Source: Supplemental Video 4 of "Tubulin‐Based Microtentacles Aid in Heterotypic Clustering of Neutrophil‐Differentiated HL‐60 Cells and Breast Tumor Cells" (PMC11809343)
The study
The authors ask whether neutrophils make microtentacles, microtubule-based protrusions known from detached tumour cells, and whether these matter for clustering, migration and reattachment. They use human HL-60 cells that overexpress Bcl-2 (to keep them alive), turned into neutrophil-like cells by 7 days in 1.3% DMSO.

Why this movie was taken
It is the drug condition of a live reattachment test; a separate movie shows the PBS vehicle control. Day 7 differentiated cells were treated with 10 µM Vinorelbine, a drug that depolymerises microtubules, and seeded from suspension in drug-containing medium over fibronectin-coated 24-well plates. Single panel, phase contrast, greyscale, no fluorescent marker. Methods give one image every 2 min for 24 h, but no clock is printed and it is unsure how much of this the file covers; many frames are repeats. Scale bar 100 µm (methods say 10x; a figure legend says 60x).

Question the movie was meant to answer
Do differentiated cells in Vinorelbine attach to fibronectin, and if so how many and how soon?

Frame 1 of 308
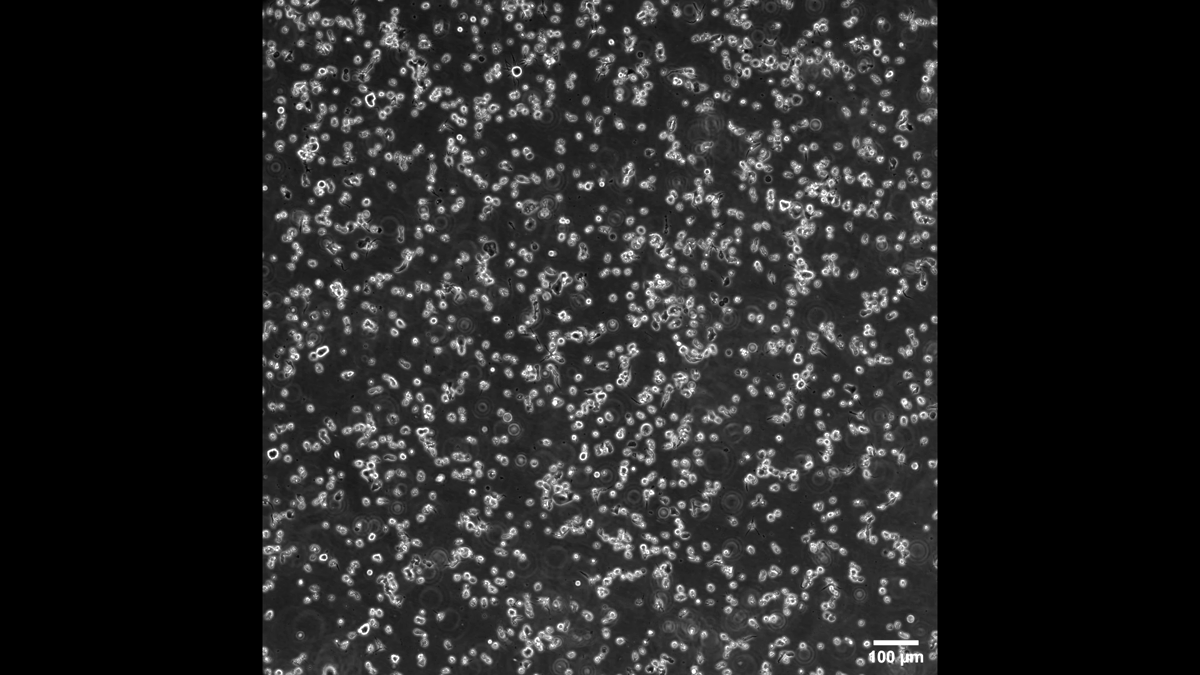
The cells are HL-60s matured by DMSO into neutrophil-like cells, seeded from suspension onto fibronectin. Leukocytes normally grip this matrix with integrins, probably β1 and β2 family here, which link through talin to actin; actin-driven protrusion then flattens the cell. Microtubules contribute differently: in detached tumour cells they push out microtentacles that help recapture a surface, and in neutrophils they restrain RhoA and myosin contraction, partly by holding GEF-H1. Vinorelbine binds tubulin and takes microtubules apart, so it could remove microtentacles yet raise contractility. The test is whether actin and integrins alone can achieve attachment, and how fast.

Most cells have settled near the substrate but remain round and phase-bright, single or in small clumps and chains, so few have spread. Faint out-of-focus rings are probably cells or debris still suspended above. A minority are already elongated, some with thin, phase-dark tapering processes that suggest early adhesion and spreading, so attachment may have begun before imaging; the delay since seeding is unknown. Those processes should not be called microtentacles, since nothing labels tubulin and the drug should oppose them. A round cell may be resting or weakly bound, and only its later movement or flattening can tell.

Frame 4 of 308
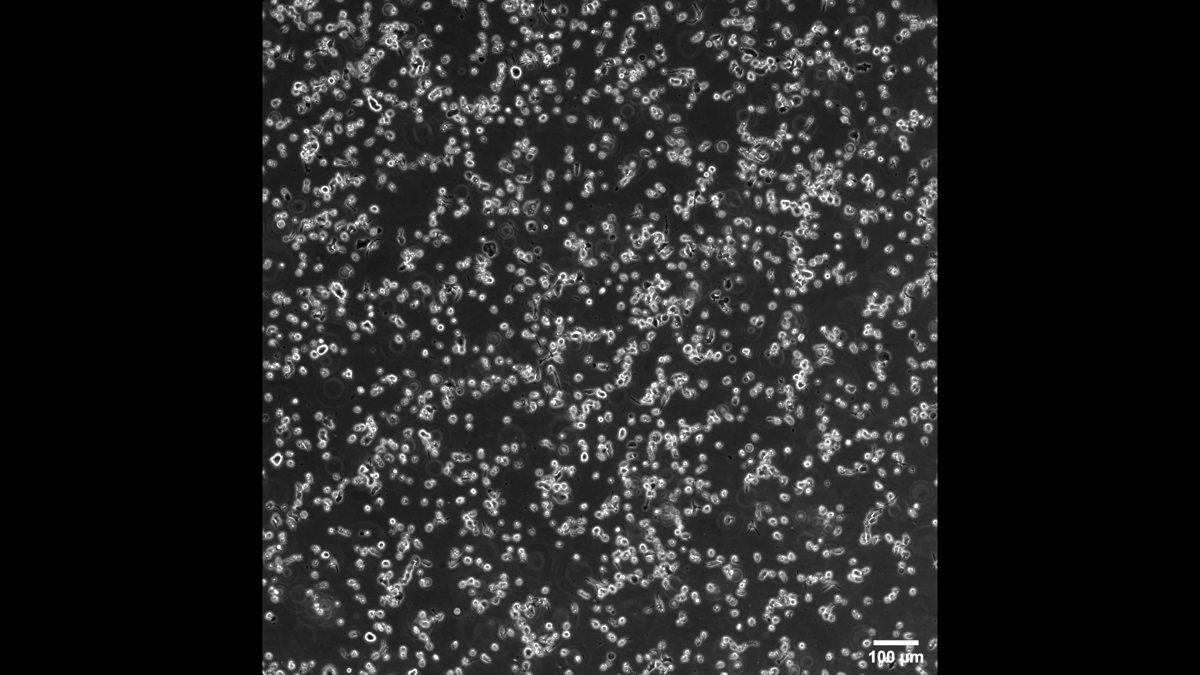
The system now separates into a small anchored population and a large, loosely held one. Cells with phase-dark, tapering processes, such as the three-pronged cell and several forked neighbours, keep their places and still hold those processes, so they probably have working integrin-actin adhesions despite the Vinorelbine. These grips look as though they predate the movie, so their onset cannot be timed here.

Most single round cells, by contrast, cannot be matched to their earlier positions and remain phase-bright, which suggests weak or no adhesion. They may be drifting with the medium, rolling or crawling; frames this far apart cannot separate these, so displacement alone is not evidence of migration.

Several clumps stay put while their membership and outline change, with one chain breaking up and a neighbouring clump gaining cells. A few anchored cells probably hold each clump while loose cells join or leave through weak contacts. No broad wave of spreading has begun.

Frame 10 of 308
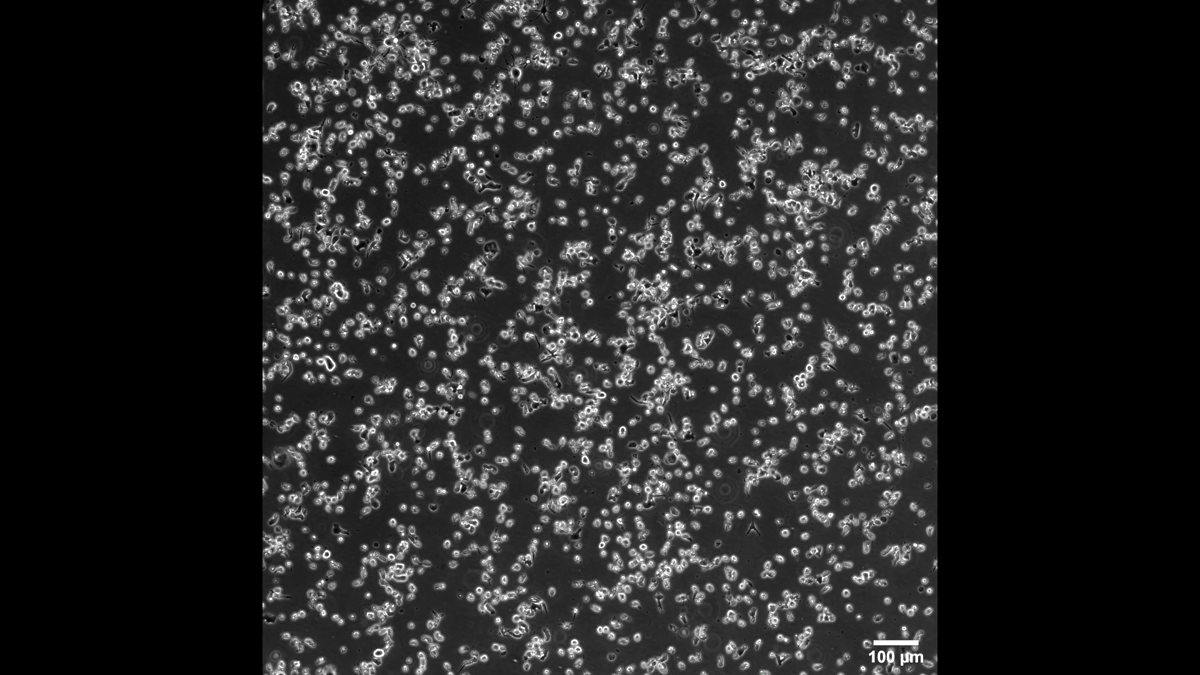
Anchorage is spreading modestly despite the Vinorelbine: more cells now carry phase-dark, flattened or tapering processes, often at the edges of clumps, as in the spiky aggregate toward the upper left. Integrin-actin adhesion can probably support this without an intact microtubule network, although microtubule loss itself is not shown here. With GEF-H1 released, higher RhoA-myosin contractility might favour short, retracted tails over broad lamellae, but that is a guess. The three-pronged cell keeps its place and outline, consistent with firm attachment; such stillness also means it is not crawling.

Most cells remain round and phase-bright, and many still change position. Some clumps have become denser, notably in the upper right, while the long chain in the lower right has come apart, so cell-cell contacts remain reversible. Drift, capture by anchored cells or active crawling could each explain this. Fewer out-of-focus rings suggest that suspended cells have settled or drifted away, so rising numbers at the substrate alone would not prove attachment.

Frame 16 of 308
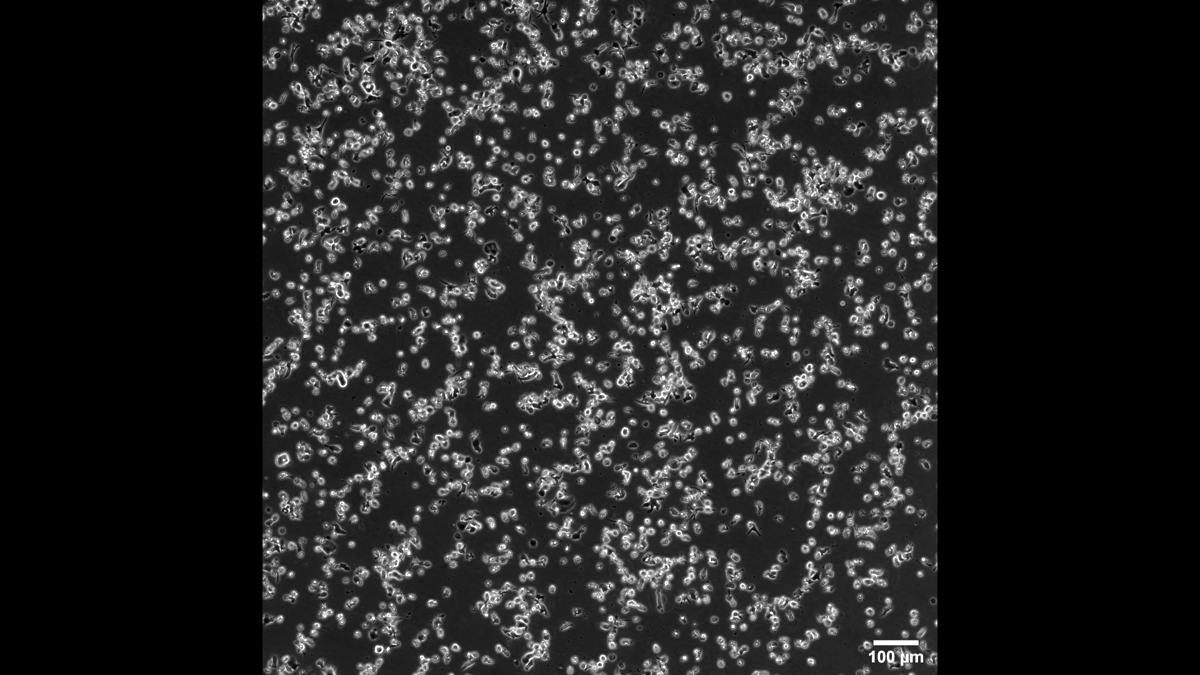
Adhesion continues to build cell by cell under Vinorelbine, while the loosely held majority keeps regrouping. The three-pronged cell and the spiky cells at the upper left keep their places and processes, and some cells nearby now extend longer phase-dark prongs. A few more flattened, phase-dark cells lie among the round ones in the lower left. Actin-driven spreading on integrins is the likeliest cause, though a dark, shrunken or dying cell can look similar in phase contrast without a viability marker.

Round cells are changing neighbours and gathering into denser strands and clumps, leaving larger cell-free gaps. Spread cells may catch them, helped by leukocyte-leukocyte contacts such as β2 integrin-ICAM binding, but crawling or medium drift would also bring cells together. This clustering therefore cannot be counted as attachment to fibronectin. Out-of-focus rings are now almost absent, which fits settling being nearly complete in this field. Most cells are still rounded, so attachment remains partial.

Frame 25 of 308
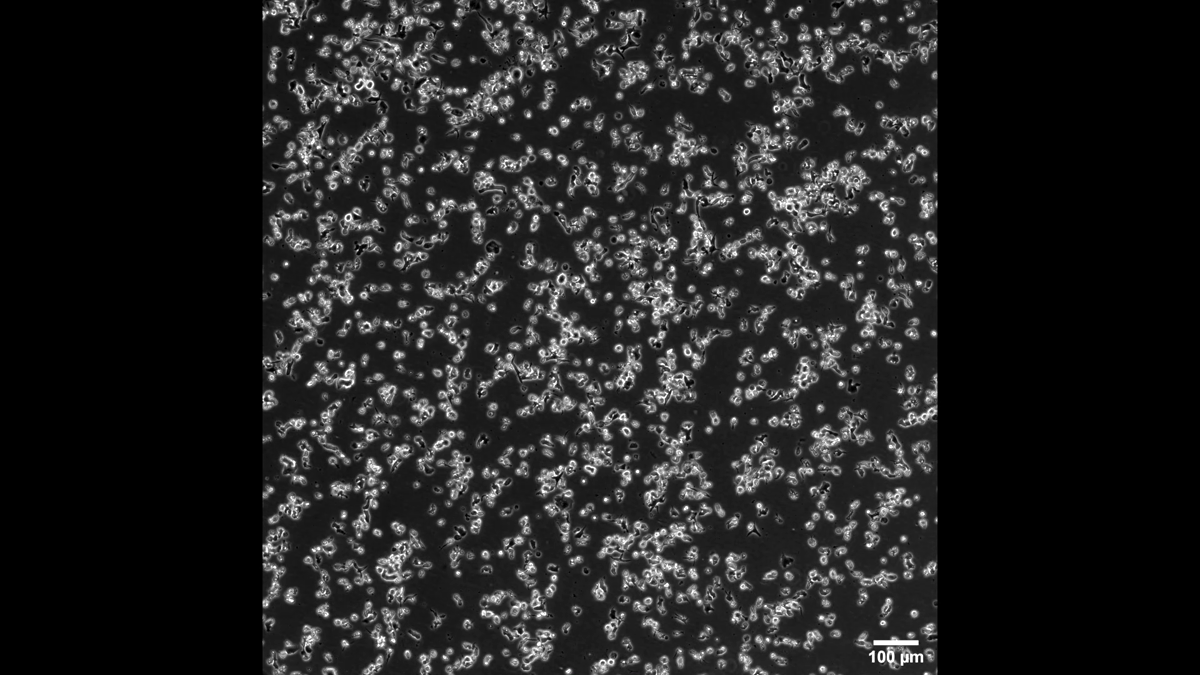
Firm attachment is still being gained one cell at a time under Vinorelbine, and one case can now be followed. Just below the three-pronged cell, a cell turns phase-dark and angular early in the interval, then keeps its place and flattened outline to the end. Staying put makes integrin-anchored, actin-driven spreading more likely than drift, although a dying cell stuck to the matrix could look similar.

Other cells now carry long, thin dark processes, notably in the upper centre and mid-field. These argue against my earlier guess that heightened contractility would keep tails short. They may be actin-based extensions or rear tails that stay stuck as the body pulls away.

Looser cells keep trading partners: a vertical strand in the lower right breaks up, and a side strand from the neighbouring clump forms and then disperses, while the clump itself persists. Cell-cell links therefore remain weaker than the anchored cores. Most cells are still phase-bright and unspread.

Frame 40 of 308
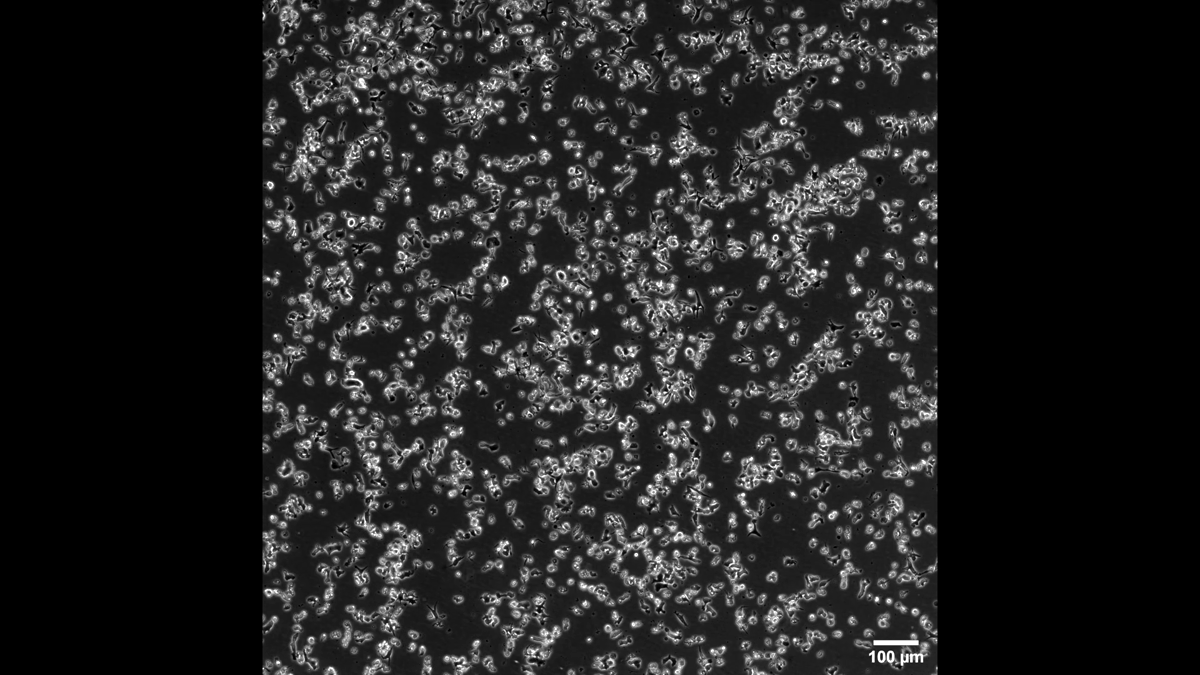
Adhesion and contraction now seem to work side by side under Vinorelbine: more cells are spreading, and their long extensions differ in how long they last. More phase-dark, multi-pronged cells appear, especially along the top and within the right-hand clumps, suggesting that integrin-actin anchorage is still being recruited. In the lower left, one dark cell holds its site while its outline shifts from compact to elongated, which argues for active cytoskeletal remodelling rather than a corpse stuck to the matrix.

A long thin process in mid-field is lost among crowding, prong-bearing cells, by retraction, detachment or cover. In the upper centre, by contrast, a forked dark cell keeps its long prongs at one site, and a straight dark process becomes distinct on the side of the three-pronged cell toward the field's centre. Contraction, even if raised, therefore does not shorten every extension.

Only one to a few loose cells stop against the three-pronged cell, whose far side stays empty, while a dense oblique strand forms beneath another spread cell on the right. Anchored cells may act as capture sites, by contact or recruitment. Round, phase-bright cells remain abundant, so attachment is gradual and incomplete.

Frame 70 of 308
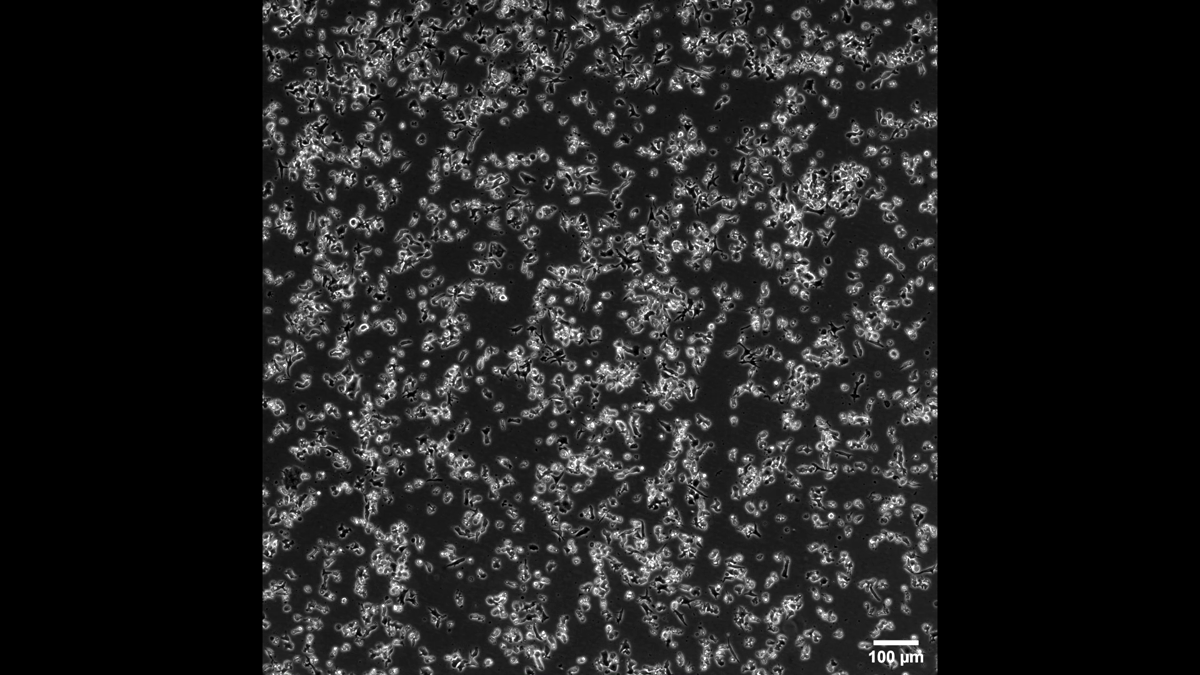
Integrin-actin adhesion is now widening across the population under Vinorelbine: phase-dark, flattened or multi-pronged cells are clearly more common, especially along the top and mid-field, and fewer lone cells stay round and phase-bright. The rise is gradual, with no synchronous wave.

Anchored cells also keep remodelling. Below mid-field, the isolated dark cell that had elongated holds its site while turning from a horizontal dumbbell into a compact, then upright form. Left of centre, a multi-pronged cell emerges early and stays to the end as its prongs rearrange. Actin turnover and myosin tension probably drive both, which makes death a poor explanation for these two cells.

Slender dark rods are a different case. The straight one near the three-pronged cell, about 60 µm long, keeps its site and angle throughout, and a shorter one, about 30 µm, lasts through the later half in the lower left. Their unchanging outlines are weaker evidence for live extensions than prongs that rearrange, and some rods could be damaged cells.

The oblique strand on the right breaks up while its spread cell remains, whereas the upper-right clump becomes rounder around dark cells. Substrate anchorage thus outlasts many cell-cell contacts.

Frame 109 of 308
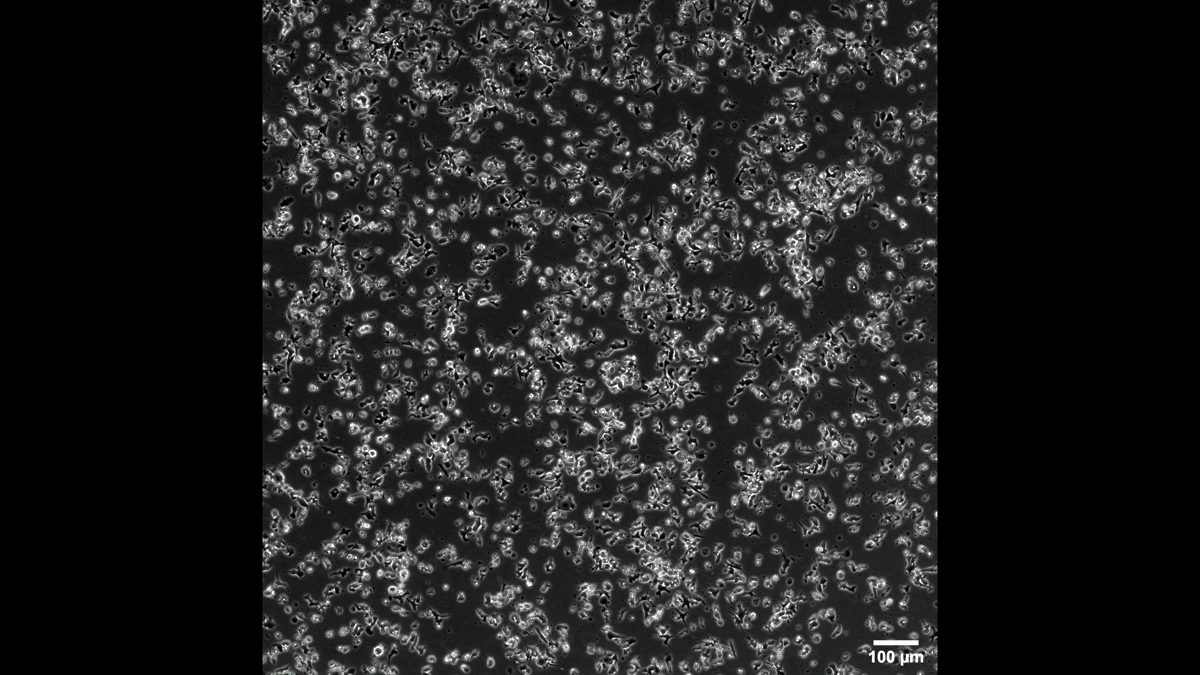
Substrate anchorage keeps deepening under Vinorelbine while cell-cell grouping stays fluid. More cells are small, dark and angular, and fewer are round and bright. They are also more evenly scattered, with single cells entering former gaps, which probably reflects crawling by actin-driven motility, though drift of unspread cells remains possible.

Two neighbouring multi-pronged cells left of centre hold their sites throughout as their prongs rearrange, so their integrin-actin grip is durable. The lower-left dark rod also stays, but swings from horizontal to steeply tilted at similar length. It may be pivoting on a limited attachment, so its persistence is weak evidence for stable extensions in live cells.

Clumps take opposite paths. Near the centre, a loose group tightens into a rounded, separated cluster late in the interval, perhaps by cell-cell adhesion and actomyosin pulling. A small lower-left clump breaks up and the upper-right one loosens, consistent with cells exchanging neighbours for matrix contacts. Many cells remain incompletely spread.

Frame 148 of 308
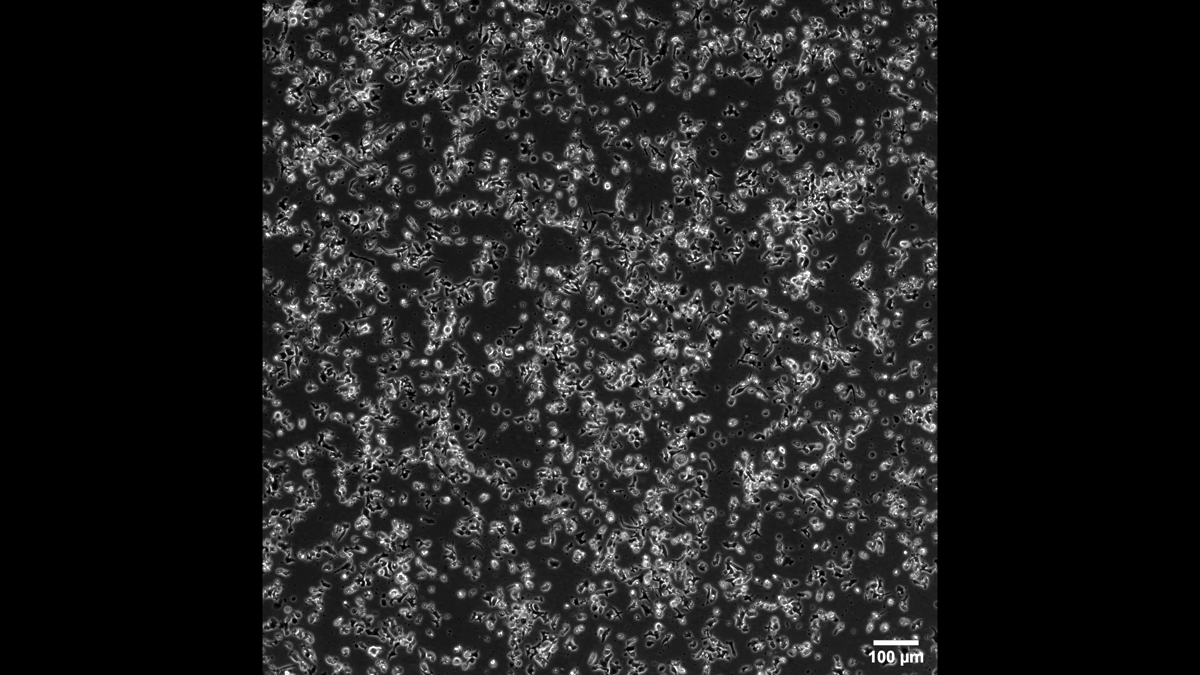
The attached population is now mostly maintaining and reshaping its grip under Vinorelbine, with only a modest further gain in spread cells, while cell-cell grouping keeps turning over. To the right of centre, a dark, multi-pronged cell holds its site throughout as its outline shifts, and a forked neighbour just below also stays and ends as a broad, bent shape. Durable integrin adhesion with continuing actin remodelling would explain both.

Above centre, two slender dark cells also stay put: the upright one barely changes, whereas the horizontal one becomes longer with splayed ends. That change suggests a living cell; the unchanging one could be firmly anchored or dead.

The rounded central cluster loosens early and is gone by mid-interval, so the tightening I described was temporary rather than lasting consolidation. The upper-right clump also opens further. Its cells may be crawling apart as matrix grip outcompetes weak cell-cell bonds, but loss of contacts alone could do this. Many cells remain round or only partly spread.

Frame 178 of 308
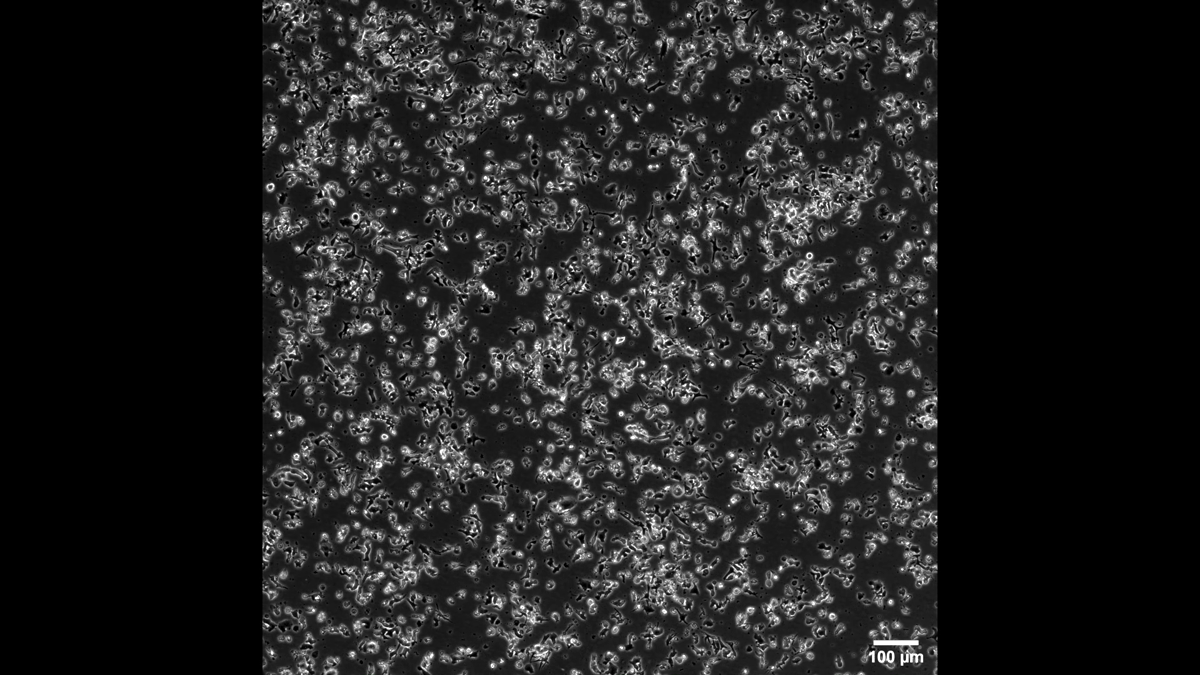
Under Vinorelbine the attached cells now seem to be near a steady state: they hold and reshape their grip, with little clear net gain in spreading. Above centre, the two slender dark cells keep their places, and the horizontal one keeps its forked ends, so its extension is durable. Anchorage is still turning over elsewhere. A tall, forked dark cell right of mid-field becomes distinct in the later half and then stays, whereas the dark multi-pronged cell further right holds its site but ends less distinct, through partial retraction or overlying neighbours. Integrin adhesion with ongoing actin remodelling fits both.

Cell-cell contacts remain in flux. Long, pale cells come together below centre by mid-interval and stay side by side, and a loose group gathers late to the right. The upper-right clump persists as a dense patch, so its earlier opening was not steady dispersal, which weakens my idea that matrix grip outcompetes cell-cell bonds. Many cells remain rounded or only partly spread.

